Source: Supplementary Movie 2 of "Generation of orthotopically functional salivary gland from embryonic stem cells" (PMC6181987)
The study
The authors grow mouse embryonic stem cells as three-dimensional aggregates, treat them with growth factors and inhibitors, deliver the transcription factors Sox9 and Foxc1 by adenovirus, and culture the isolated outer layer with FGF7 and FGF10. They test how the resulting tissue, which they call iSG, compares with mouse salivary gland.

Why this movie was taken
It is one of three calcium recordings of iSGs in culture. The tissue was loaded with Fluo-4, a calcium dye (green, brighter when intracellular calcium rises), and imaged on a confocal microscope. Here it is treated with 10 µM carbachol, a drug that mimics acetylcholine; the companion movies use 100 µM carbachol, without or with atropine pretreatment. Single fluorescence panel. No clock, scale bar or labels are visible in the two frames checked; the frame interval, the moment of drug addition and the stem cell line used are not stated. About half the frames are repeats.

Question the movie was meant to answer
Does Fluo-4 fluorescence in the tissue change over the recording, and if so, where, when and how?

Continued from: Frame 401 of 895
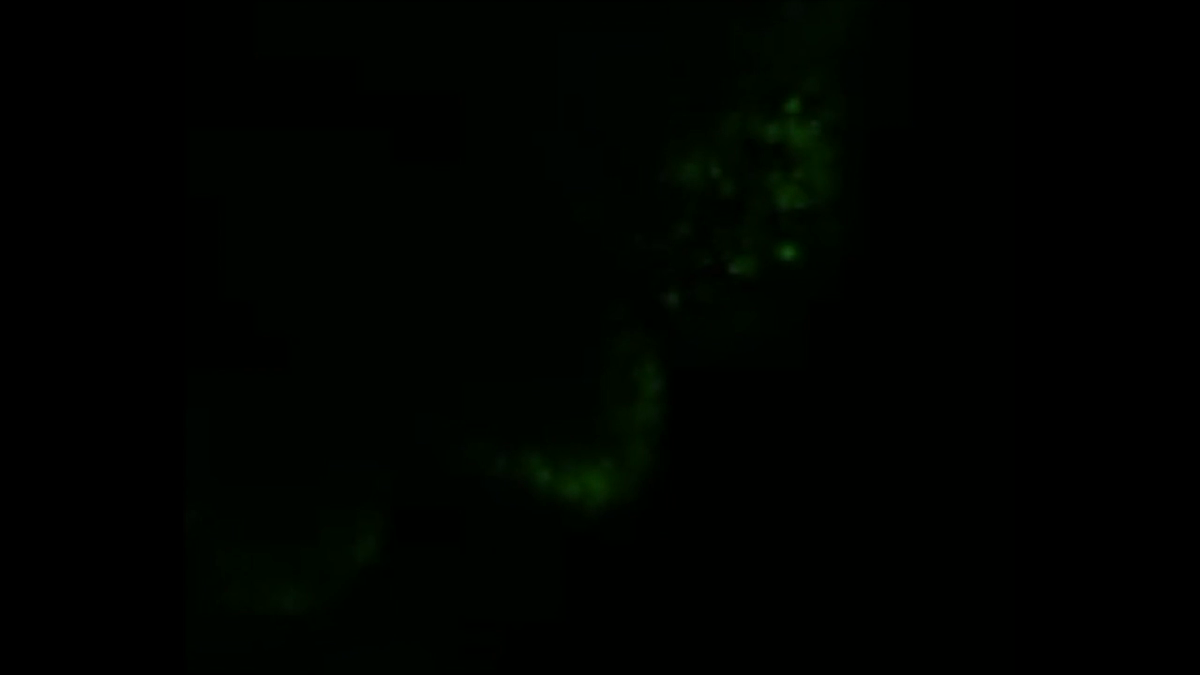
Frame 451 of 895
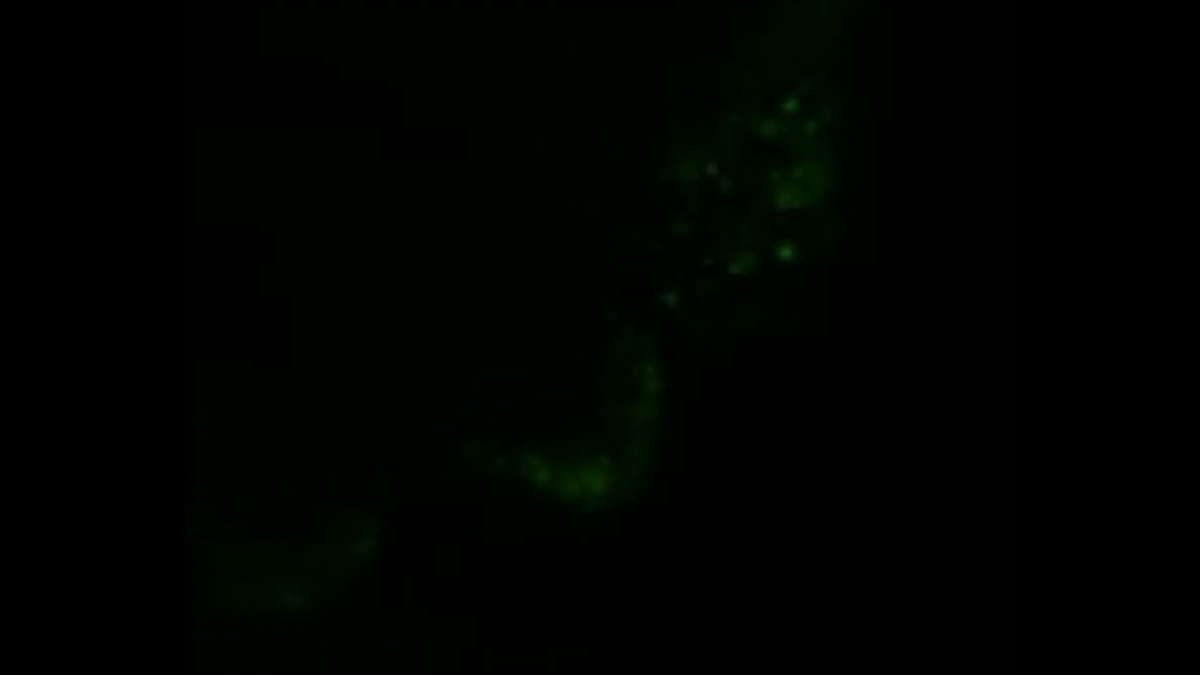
The cell inside the cluster's upper margin keeps oscillating while the tissue around it continues to clear calcium. Its second spike decays by about frame 411, and a third comes at frames 435-437, about 36 frames after the second, much as the second followed the first by about 38. The third spike is somewhat weaker and is gone by about frame 447. Three spikes in one place, each with a fast rise and slower decay, make repeated release and reuptake from the store much likelier than a focus change or flicker. Shrinking spikes suggest that the drive is weakening or the store refills less completely each time.

In most other cells the first response is simply running down. The middle of the margin has lost over four fifths of its gain, the bend has lost more than half, and the compact bright cell is now declining too. The lower part of the margin loses little more here. Pumps outpacing entry, with waning receptor drive, would produce this; bleaching could add a slow common loss. No new cells are recruited, and cell positions change only slightly.

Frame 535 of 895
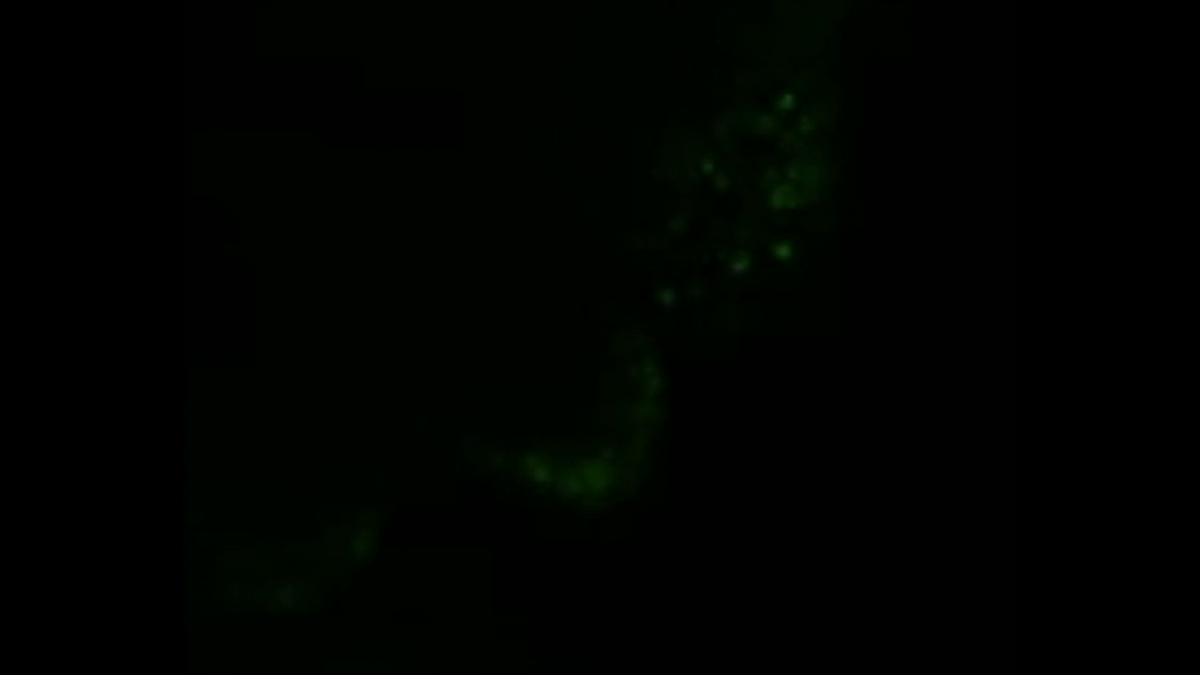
The calcium response is ending in most of the tissue, and the oscillating cell inside the upper margin gives a fourth, weakest spike. This spike peaks at frame 489, about 52 frames after the third, so the spikes have become both smaller and further apart; no other follows by frame 535. Slower, weaker spiking is what falling IP3 or poorer store refilling would give. In a salivary duct line, oscillations are faster when the agonist is stronger (PMC5310762).

Fluo-4 in the middle of the cluster's margin and in the upper limb is back at about its starting level. The band as a whole has lost about four fifths of its gain, and the compact bright cell has dimmed close to its level just before it responded. Since removal of the drug is not described, desensitisation or reduced entry could have let the pumps restore resting calcium.

The uppermost cell and the inner pair do not follow: they stay bright or gain slightly. Lasting high calcium, trapped dye or focus could explain them, so they do not prove ongoing muscarinic signalling. The cluster shifts slightly as a group, and the lower cell's bright spot and diffuse body look more like one compact cell again, supporting overlap or focus rather than a true separation.

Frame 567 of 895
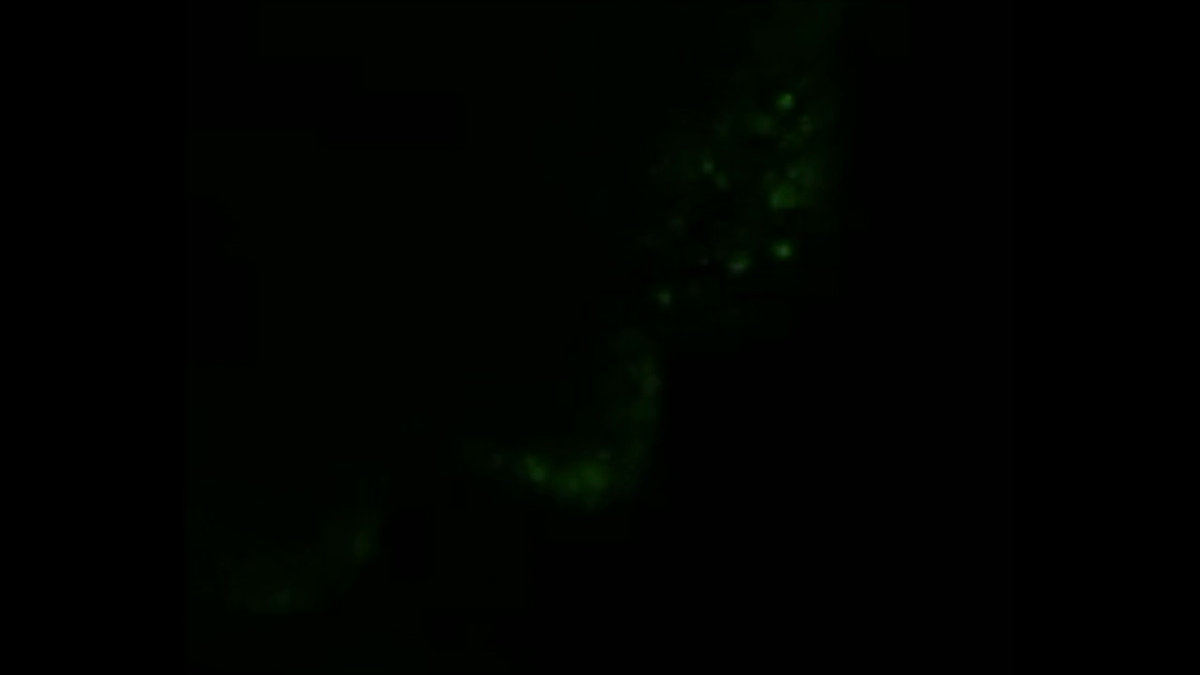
The tissue's calcium barely changes over this interval, with most cells already close to their level before the response. Fluo-4 in the band's bend and in the cluster is only slightly above that earlier level, and the small differences are no larger than flicker. The first response has therefore largely run its course; the little that remains could be weak continued calcium entry or slow changes in dye and focus.

The cell inside the upper margin stays quiet. The gap since its spike at frame 489 is now longer than any between its earlier spikes, so its oscillation has probably stopped. The compact, uppermost and paired inner cells remain bright, but they had begun to differ from the diffuse cells before the response and are poor guides to it. Cell positions barely change, and nothing here indicates contraction or secretion.

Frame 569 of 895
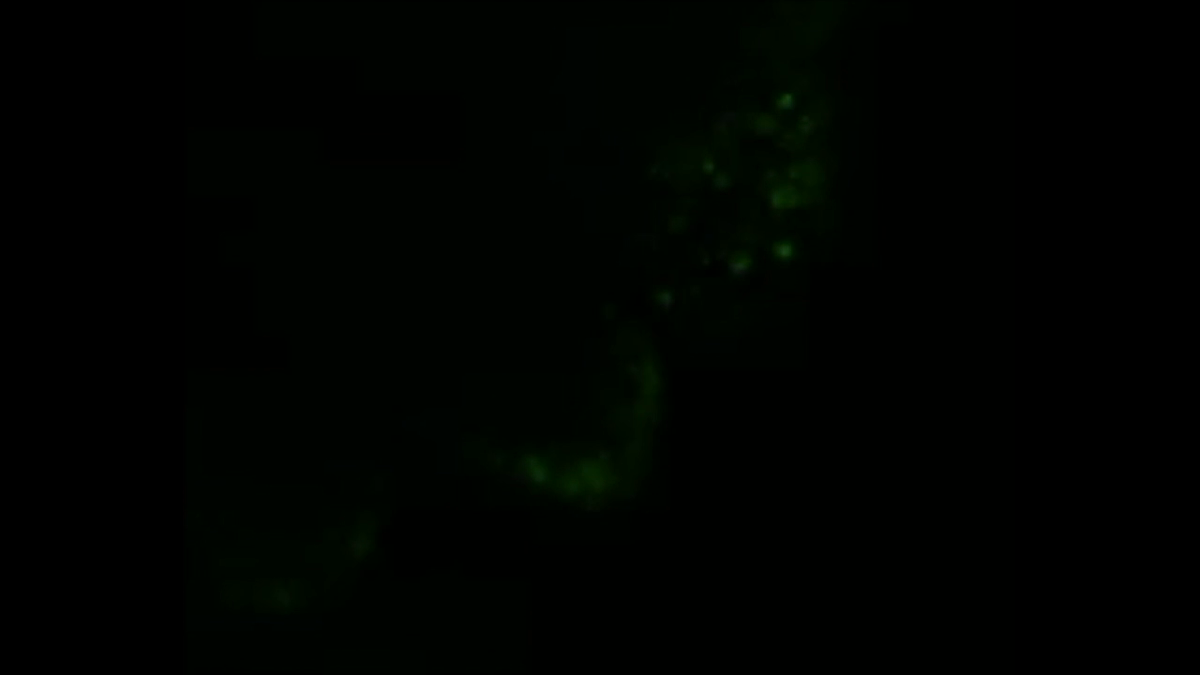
The tissue's calcium did not visibly change over these two frames: the cluster's cells and the band's bend keep the low level they had reached after the response, and the cell inside the upper margin does not fire. So short an interval adds almost no evidence on whether the remaining small signal is still declining.

The diffuse marginal cells look slightly smoother, and very faint spots emerge on the cluster's inner side and near the band's upper end. These small differences appear together in separate regions within one frame step, with no cell climbing or spreading signal to a neighbour, so video compression redrawing dim detail is likelier than new calcium release. The earlier spikes inside the upper margin were different: each was confined to one place and decayed over many frames.

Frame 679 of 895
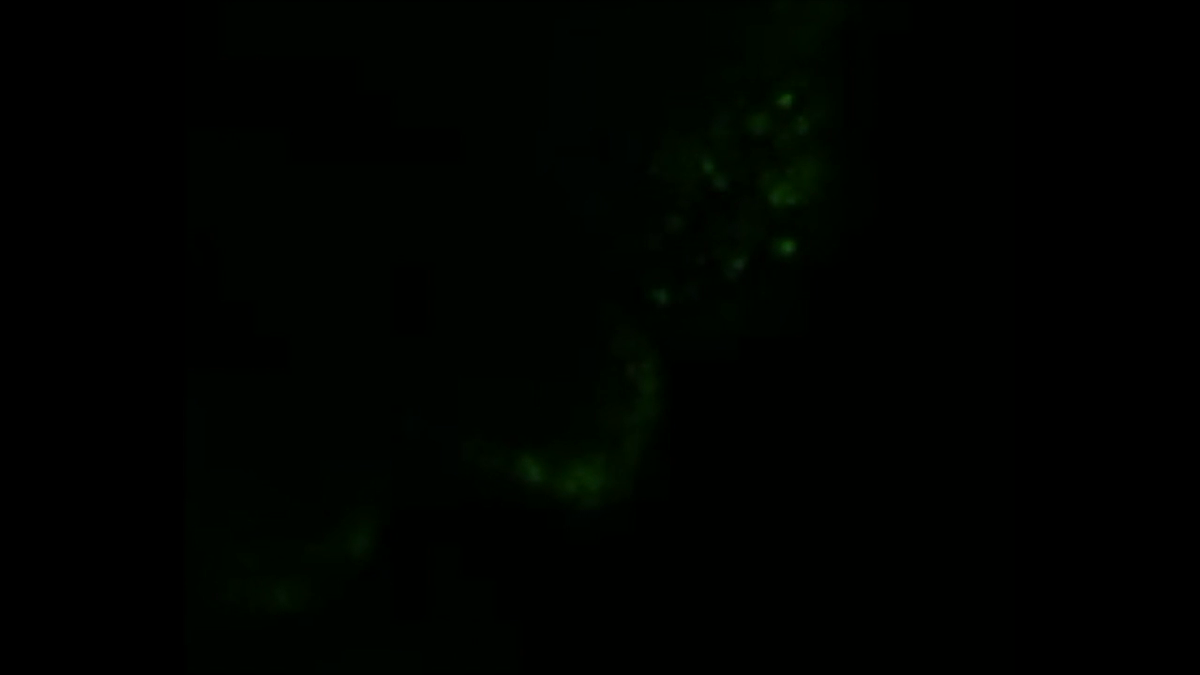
Most of the tissue stays near its level before the response, and the band's bend and the cluster drift down only slightly further. The cell inside the upper margin remains silent throughout, so its oscillation has not resumed.

The lower cell of the cluster, which filled out around frame 300, loses Fluo-4 from its diffuse body in small steps from about frame 606. By frame 679 little more than a small spot remains, much like its appearance before it responded. SERCA and plasma-membrane pumps may be finishing calcium clearance there, later than in other cells. Movement is an equal rival: the cluster is still creeping and changing shape, so the cell could be leaving focus.

The compact bright cell keeps its signal, and the inner pair has grown slightly brighter, so uniform bleaching cannot explain the lower cell's loss. The pair's slow, steady gain lacks the sharp rise and decay of the carbachol-period response; it looks more like cells moving into focus or slowly accumulating calcium or dye.

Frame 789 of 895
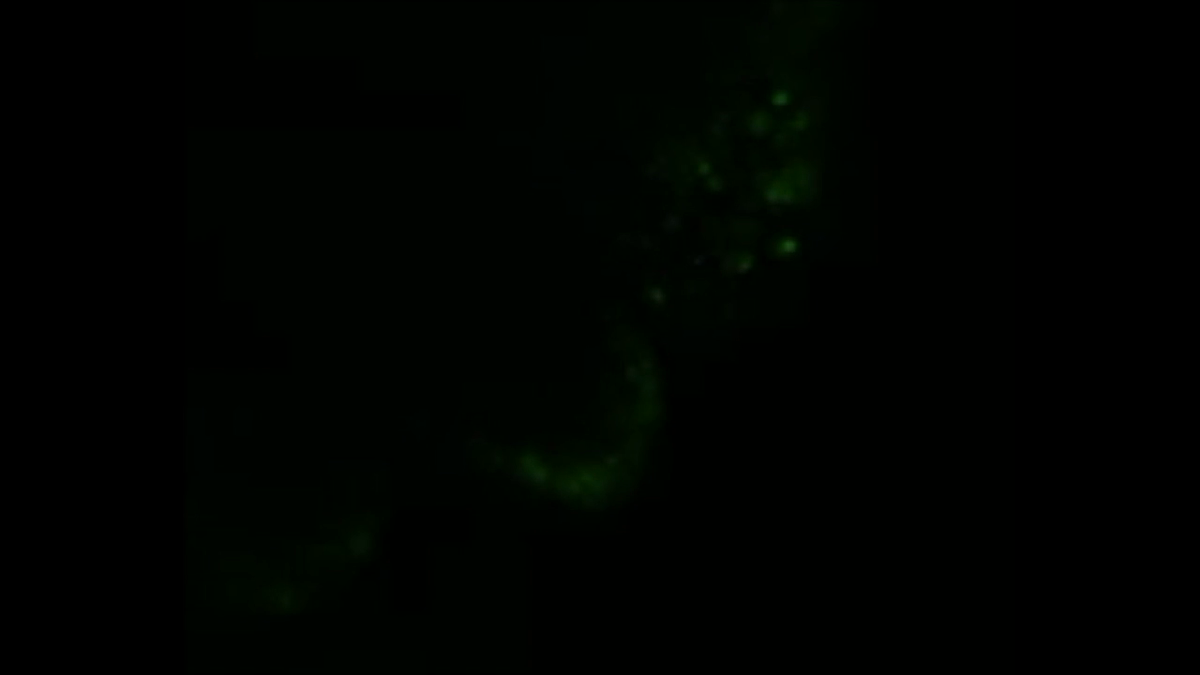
The tissue remains quiet near its level before the response, with no new recruitment and no further spikes from the cell inside the upper margin. Fluo-4 in the band's bend stays within about a tenth of that level, and the compact bright cell and inner pair hold steady. Nothing in the diffuse cells points to continued strong calcium entry, although a weak one could not be told from slow changes in dye or focus.

The lower cell changes most: its small spot sharpens from about frame 699, and by about frame 717 a diffuse body is again visible beside it and mostly stays. This weakens the last note's reading that the cell was clearing its calcium; movement through focus now seems at least as likely, and a modest second rise is possible.

The cluster is deforming rather than drifting as one piece, since its upper and inner cells shift one way while the lower cell and compact cell move slightly the other. Loosely held cells settling could do this; nothing here shows contraction or secretion.

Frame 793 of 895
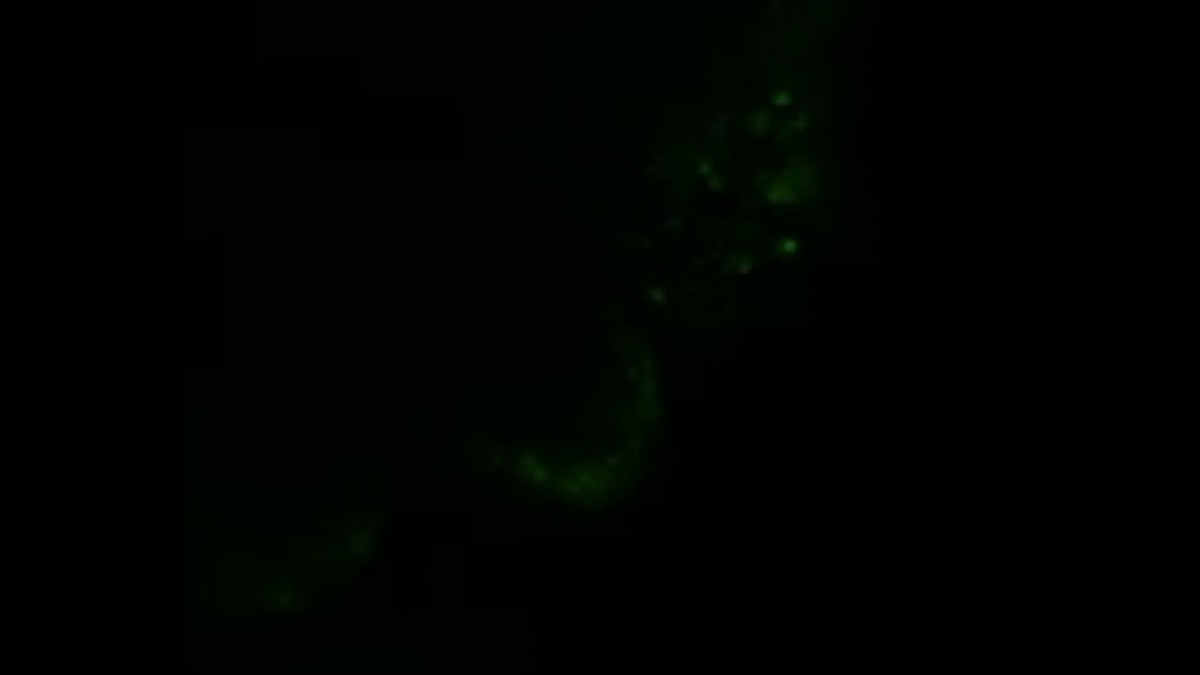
The tissue's calcium did not visibly change over these few frames. Fluo-4 in the band's bend and the cluster's diffuse cells stays near its level before the response, the compact bright cell and inner pair keep their signal, and no cell is recruited or fires again. So short an interval says little beyond the absence of new release.

The lower cell keeps its diffuse body, and its small spot now sits slightly apart, toward the body's lower edge, without a clear gain in total signal. Two overlapping objects, such as a cell and a fragment, moving slightly relative to each other would explain this better than new calcium release. The difference is close to frame-to-frame flicker, and compression redraws faint edges across the cluster and band at the same time, so it does not settle whether the body's earlier return was movement or a second rise.

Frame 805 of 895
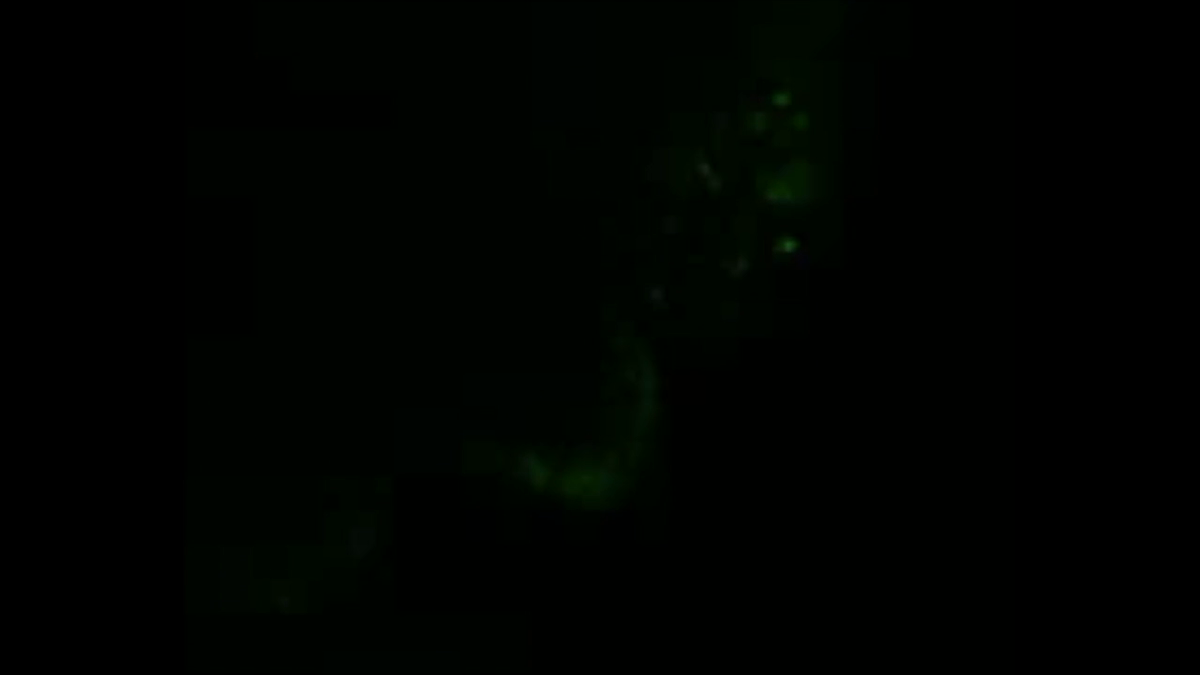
The tissue probably keeps the low, quiet calcium state it had reached, because the widespread loss of Fluo-4 seen here does not look like cells clearing calcium. The inner pair, the lower cell, the isolated cell between cluster and band, the band's upper limb and the far-side patch all weaken together, although they had behaved differently until now. They also lose fine detail and turn blocky without moving, which points to video compression recoding dim areas, much as in the opening frames. The compact bright cell, the uppermost cell and the lower part of the margin keep most of their signal, as does the band's bend.

A true collapse of calcium could lower many cells at once, but most of the diffuse cells had little raised signal left to lose. The companion recordings of other tissues step down at this same frame, which a physiological change in this tissue would not explain. Until detail returns, the lower cell's faded body says nothing about its calcium.

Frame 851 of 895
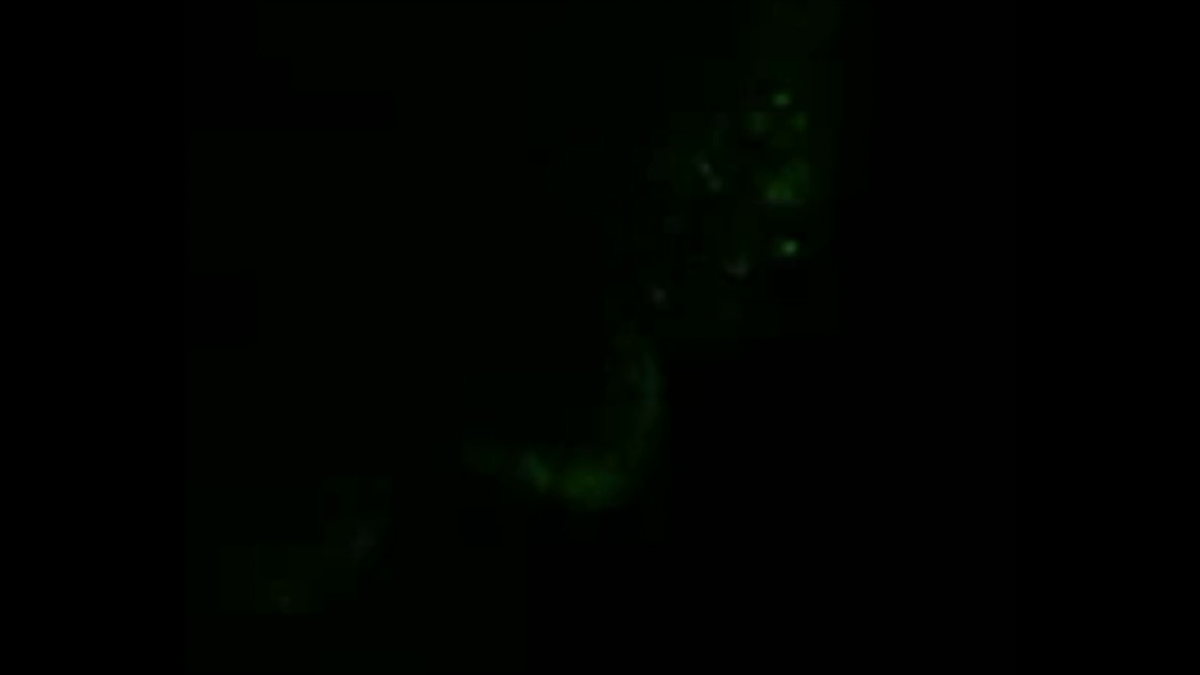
The tissue stays quiet, and the widespread fading at frame 805 still reads as compression rather than cells clearing calcium, although detail returns only in part. The band's upper limb regains its earlier signal, and the isolated cell and lower cell recover some of theirs, while the inner pair and the far-side patch remain dimmer and blocky. Gradual refilling of dim detail, different from place to place and never climbing above the earlier level, suits the encoder better than a calcium collapse and recovery. The dim cells are therefore poor evidence for calcium in either direction from here on.

The compact bright cell and the band's bend stay nearly level, and the bend is within about a tenth of its level before the response. The lower cell shows a crescent-shaped body again, but its outline keeps changing, so its calcium remains uncertain. The compact cell edges slightly further from the margin, continuing the cluster's slow deformation. No cell is newly recruited or fires repeatedly.

